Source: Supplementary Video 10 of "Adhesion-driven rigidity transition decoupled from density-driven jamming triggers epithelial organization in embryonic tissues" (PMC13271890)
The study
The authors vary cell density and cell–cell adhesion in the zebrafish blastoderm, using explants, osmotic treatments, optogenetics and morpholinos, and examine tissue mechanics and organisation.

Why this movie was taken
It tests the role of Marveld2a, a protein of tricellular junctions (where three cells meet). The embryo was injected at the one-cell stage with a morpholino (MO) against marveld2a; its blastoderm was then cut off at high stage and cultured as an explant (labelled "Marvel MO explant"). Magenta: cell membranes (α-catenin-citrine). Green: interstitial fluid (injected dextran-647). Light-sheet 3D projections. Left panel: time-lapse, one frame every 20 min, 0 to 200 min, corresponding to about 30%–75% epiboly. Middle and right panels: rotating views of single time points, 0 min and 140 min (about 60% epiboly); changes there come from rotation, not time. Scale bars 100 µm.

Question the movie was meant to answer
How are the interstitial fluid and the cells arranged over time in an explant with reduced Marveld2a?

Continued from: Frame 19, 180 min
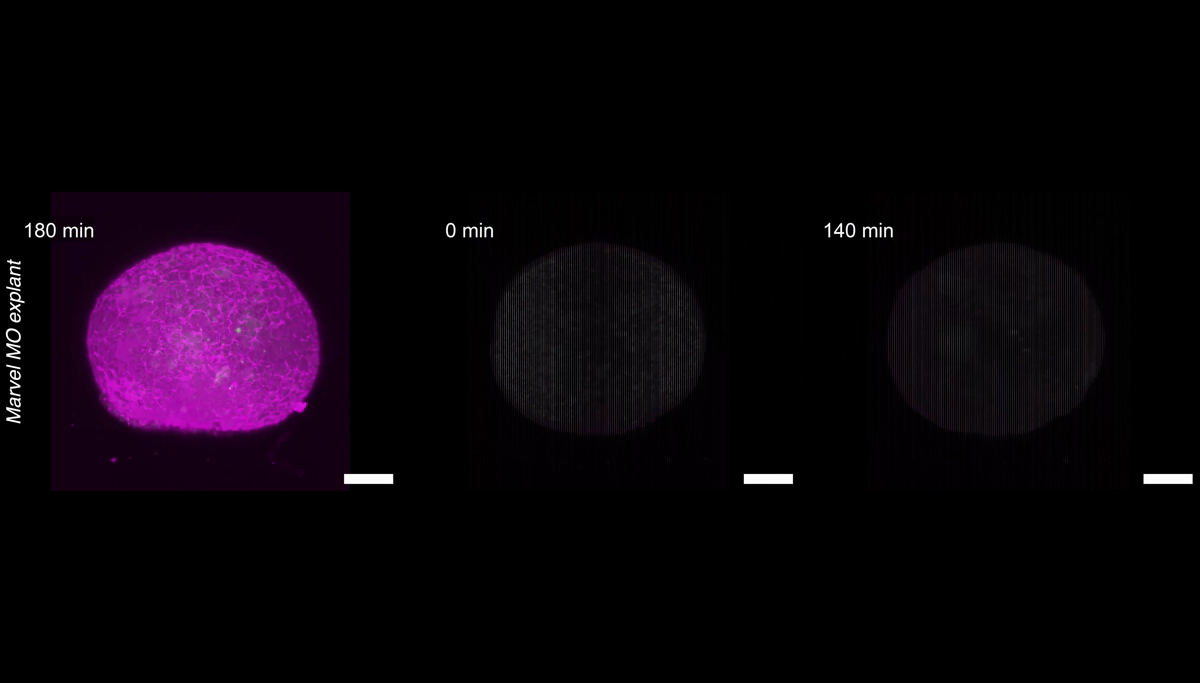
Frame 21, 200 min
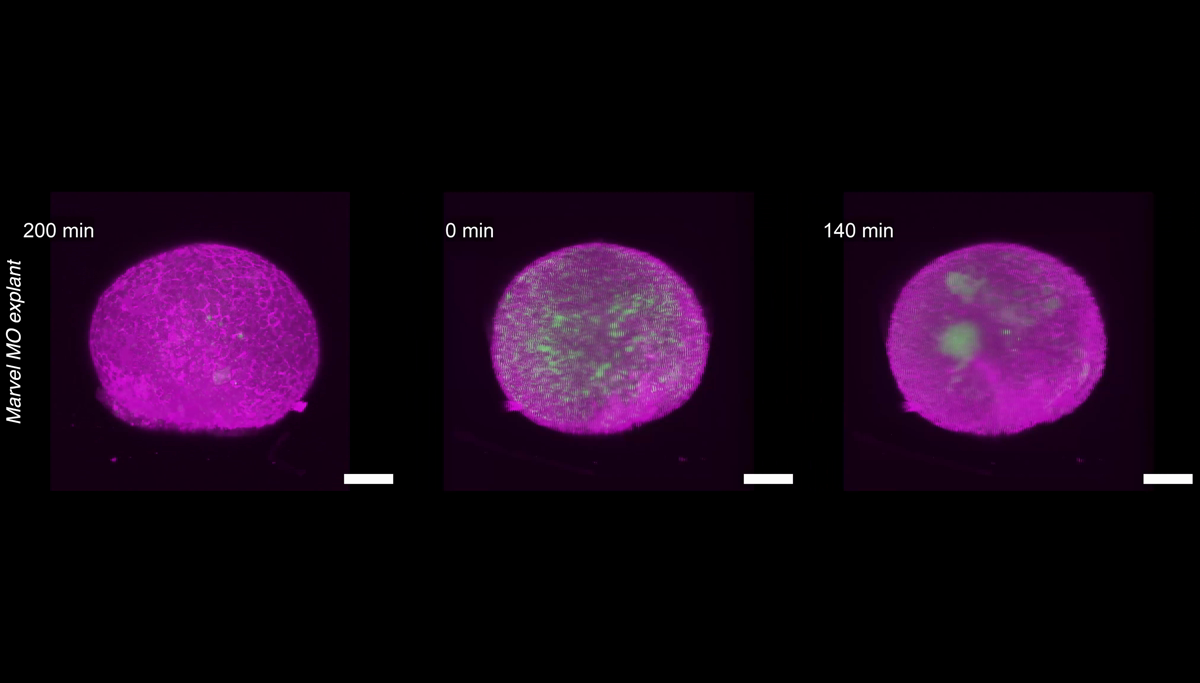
The explant finishes with little visible interstitial fluid: from 180 to 200 min the remaining haze of the central pool fades, leaving a few faint specks and one small patch below the centre. Tissue where the pool lay has probably closed. The persistent droplet now dims by about a quarter, having been steady since 60 min, so signal loss may explain part of this last decline but not the pool's earlier collapse. The explant's projected outline is about 4% smaller than at 80 min, which would fit modest fluid loss but could also come from compaction or a change of shape.

The rotated views are visible again and show the main contrast: many small gaps at 0 min, and a few pools at 140 min. Seen almost from the side, the largest 140 min pool is a rounded lumen deep among the cells, with only a thin patch near the surface elsewhere.

With Marveld2a targeted, fluid still went from dispersed gaps to pools, but several small, short-lived ones. The companion control-morpholino explant keeps one broad lumen to 200 min, and an explant with reduced Lsr, another tricellular protein, gathers no comparable pool. This suggests that tricellular proteins help fluid collect in a lasting lumen, although one explant per condition cannot establish it.

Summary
In the zebrafish blastoderm, deep cells adhere through cadherin contacts that α-catenin links to cortical actin. Adhesion and cortical tension together set whether fluid-filled gaps stay open at cell corners. In this marveld2a-morphant explant, dextran-labelled fluid began in many small gaps (0 min). From 20 to 60 min the gaps shrank to a fine, dim speckle, probably as cell contacts spread. Local pools became visible by 80 min, and those at the margin and centre grew by 100 min. A pool then appeared higher on the dome (120 min) while the marginal one shrank and disappeared (140 min), leaving one broad central pool by 160 min. That pool collapsed by 180 min, and little fluid signal remained at 200 min. Rotation at 140 min places the main pool deep among the cells, as an internal lumen. Fluid probably moved through connected gaps, parting tissue that later closed again. The explant's outline changed little, so most rearrangement was internal.

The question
With Marveld2a targeted, fluid went from dispersed gaps among the cells (0 min) to a fine speckle (60 min), then to a few shifting pools surrounded by closely apposed cells (80–160 min), and largely faded (180–200 min). Untreated blastoderm explants are known to form a main luminal cavity (PMC7190352). The companion control-morpholino explant gathers one broad lumen by 80 min and keeps it to 200 min, while the Lsr-morphant explant gathers no comparable pool. The marveld2a morphant lies between: fluid pools, but in smaller, scattered and short-lived lumens. This supports a role for Marveld2a in forming or keeping a single lumen. It does not prove one, because each movie shows one explant, starting fluid and display scaling may differ, and no knockdown check is shown. Fluid volume and complete corner sealing also cannot be judged here.

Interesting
1. Pools are transient and change position: the marginal pool fades by 140 min and the central one by 180 min, although the control lumen persists. Cells may part and re-adhere repeatedly, or fluid may leak out. I am confident of the changes in view, but not of fluid transfer between pools. Faster whole-volume imaging, with photoactivated dextran in one pool, would trace it.

2. The main pool is deep, not just beneath the enveloping layer. At 140 min surface cells sweep past it about three times as far at the start of the rotation, and the near-side view puts roughly 100 µm of tissue between it and the surface. Another small patch is a thin surface crescent. I am confident of the contrast, less so of the exact depths. Optical sections with an enveloping-layer marker would show which cells line each pool.

3. A compact droplet beside the central pool keeps nearly the same brightness from 60 to 180 min, although pools nearby change. Closed contacts may isolate it, or cells may have taken up dextran. I am unsure which. Bleaching it and watching for recovery would test its connection to other fluid, and a membrane or endosome marker would reveal uptake.

